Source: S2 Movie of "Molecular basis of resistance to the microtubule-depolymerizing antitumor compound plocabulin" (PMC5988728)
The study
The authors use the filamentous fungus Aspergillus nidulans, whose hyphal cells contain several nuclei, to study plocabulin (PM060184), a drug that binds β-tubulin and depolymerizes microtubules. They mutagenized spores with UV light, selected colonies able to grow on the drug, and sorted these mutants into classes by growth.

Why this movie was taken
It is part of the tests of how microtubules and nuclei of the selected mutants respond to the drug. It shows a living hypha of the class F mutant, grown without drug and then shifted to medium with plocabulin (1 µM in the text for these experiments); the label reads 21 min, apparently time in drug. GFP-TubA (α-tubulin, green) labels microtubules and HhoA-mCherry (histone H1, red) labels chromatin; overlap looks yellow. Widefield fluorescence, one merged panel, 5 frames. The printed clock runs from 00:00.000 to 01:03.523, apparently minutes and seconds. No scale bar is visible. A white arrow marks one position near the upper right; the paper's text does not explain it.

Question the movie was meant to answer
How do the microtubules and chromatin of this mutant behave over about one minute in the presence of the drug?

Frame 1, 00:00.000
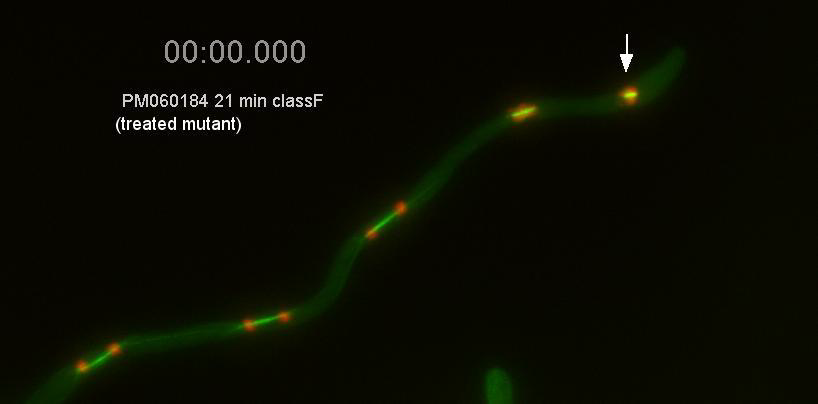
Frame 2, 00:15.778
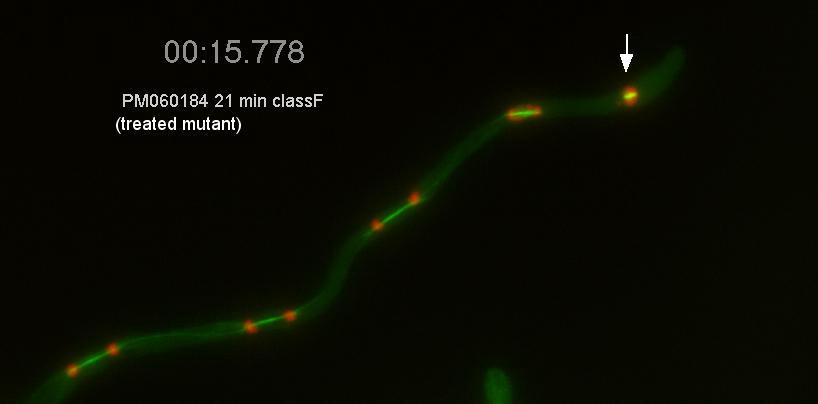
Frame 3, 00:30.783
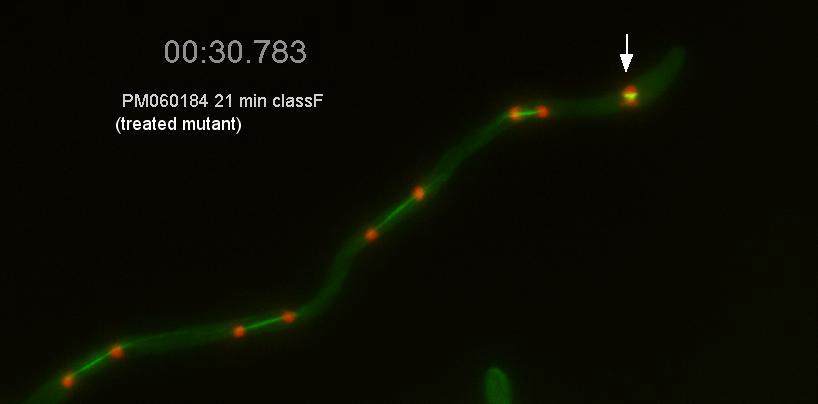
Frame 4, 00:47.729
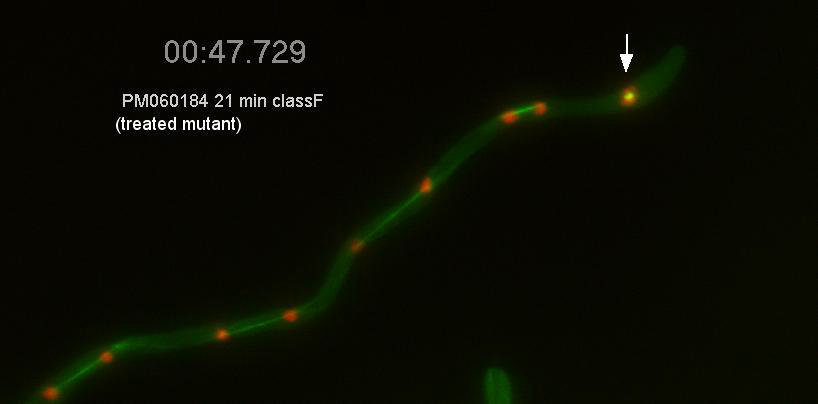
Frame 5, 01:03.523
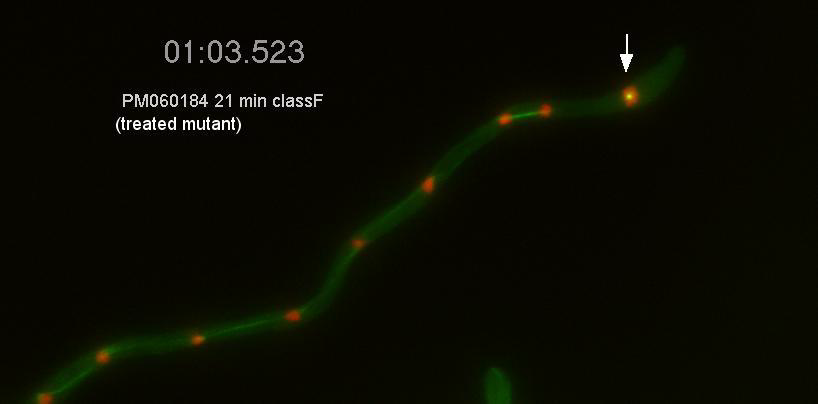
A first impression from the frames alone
One spindle shrinks to a focus without segregating while four nuclei sharing its cytoplasm segregate in drug. Seen: the arrowed nucleus's GFP-TubA bar shortens to a round focus on one undivided HhoA-mCherry mass between 31 and 64 s, and the notes measured about a fifth of its signal lost. Its neighbour enters anaphase and elongates over the same minute. Known: treated wild-type nuclei in the companion movie keep similar foci on unsegregated chromatin. Inference: resistance may be partial and depend on spindle stage, since a short metaphase spindle relying on rapid microtubule turnover may be more drug-sensitive than a bundled anaphase midzone. Position is another candidate: drug concentration or efflux could differ near the tip. Spindle tilt or focus could still contribute.

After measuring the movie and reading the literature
Tip nucleus stalls while four neighbours divide
In one drug-resistant fungal filament, the division apparatus of the nucleus nearest the tip shrinks to a dot and its chromosomes stay together during one minute while the four nuclei behind it separate theirs; the authors' own movie legend already reports the stalled tip nucleus.

The tests that would settle cause cannot be run here: there is no untreated class F hypha, second treated hypha, later frame or raw z-stack. What follows concerns one hypha.

Of its five nuclei, four segregate within the minute and one does not. The three rearmost are already in anaphase at the first frame, about 37-38 px apart. The fourth is one mass on a 22 px spindle and separates to 42 px by 64 s. The arrowed nucleus, nearest the tip, stays one mass. Its GFP-TubA bar holds its length for about 31 s, then shrinks from 12.4 to 7.1 px by one measure and 11.6 to 8.9 px by another, without drift. The same measure sees two of two untreated wild-type spindles lengthen, and three of three treated wild-type foci stay at about 7-10 px.

The signal evidence is weaker than the shape evidence. The arrowed spindle loses 31-46% depending on method, but the four dividing spindles lose 16-41% too, and its peak hardly changes. Treated wild-type foci brighten instead. The first reader's "fifth of its signal lost" therefore does not show depolymerisation. Defocus is unlikely because frames are z-projections, but tilting towards the viewer remains possible.

The first reader proposed stage or position. Position is better supported. After about 21 min in drug, with mitosis lasting minutes (general knowledge), all five nuclei probably entered mitosis in drug, and four passed metaphase. Figure 4 shows class F losing interphase microtubules near the apex and keeping them further back. Position still cannot be separated from timing or chance: the fourth nucleus lags the others by about a minute, so the fifth could simply be later.

The main point is already published. The S2 legend says the leading nucleus appears blocked in metaphase while the others pass through anaphase, and links this to apical depolymerisation. The text reports blocked and dividing nuclei. Figures 3, 4 and 8 and the supplementary text I read add no spindle measurement. Independent arrest of nuclei sharing cytoplasm is established in binucleate yeast.

What is left is small: in one nucleus, over about 30 s, the stalled spindle changes from a bar to a dot, which the passages I read do not mention. Whether it collapses or tilts, and why the apex should be sensitive, is untested.

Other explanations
1. Spindle tilting end-on, about 22%. For: length is seen only in projection; the peak is nearly constant (208 to 191 background-removed, rising 182 to 191 in the last step) while the bar shortens; signal loss is not specific to N5. Against: frames are maximal z-projections, so simple defocus is disfavoured; a tilted rod should brighten, and its total fell. Maximum projection and compression prevent a clean test.
2. Late rather than blocked, about 15%. For: N4 reaches 42 px only at 64 s, a separation N1-N3 had nearly reached at t=0, a lag of about 1 min; N5 could be later. Against: a late spindle should not shorten; 2 of 2 untreated wild-type nuclei in one hypha are closely synchronous.
3. Stage-dependent sensitivity as main cause, about 5%. For: only N5 is in metaphase at the end. Against: 4 of 5 completed metaphase in the same drug (inference from the 21 min label; N4 starts on screen).
4. Bleaching, compression or display, about 3%. For: all spindles lose signal, mostly at frame 5 in N1, N3 and N4. Against: it would not shorten one bar progressively over frames 3-5.

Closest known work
Nearest: PMC5988728 (opened; source paper): same hypha, same stalled leading nucleus, same apical-gradient explanation. Left as new: only that the bar shortens to a focus during the movie.
PMC6602339 (opened in passages): in binucleate budding-yeast zygotes with closed mitosis, checkpoint complexes are confined to each nucleus and nuclei sharing cytoplasm enter anaphase asynchronously (59.6%), or one arrests while the other proceeds. Same principle; differs in organism and in using a kinetochore mutation, not a drug.
PMC4086812 (opened in passages): A. nidulans mitotic cells accumulated with benomyl; no mixed outcome within a hypha in the passages read.
PMC6826280 (abstract opening only): metaphase spindle collapse in a fission-yeast CLASP mutant; genetic, no drug.
PMC9018073 (abstract opening only): anaphase B microtubules stable from pole to midzone in fission yeast.
PMC2922653: not in the open collection.

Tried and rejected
First aperture script locked onto the white arrow and was discarded. Drift rejected. Saturation rejected as cause for the arrowed nucleus. Simple defocus disfavoured (z-projections). Signal loss as proof of depolymerisation was tried and dropped: the four dividing spindles lose 16-41% too, and the arrowed peak is nearly constant. The fitted amplitude fall is not confirmed by raw or background-removed peaks. A cytoplasm reference for S1 landed on near-black pixels and was not used; background there rises 24 to 30, so S1 brightening may be partly display. Searches for apical drug sensitivity of hyphal microtubules and stage-dependent spindle sensitivity gave no direct match among returned titles.

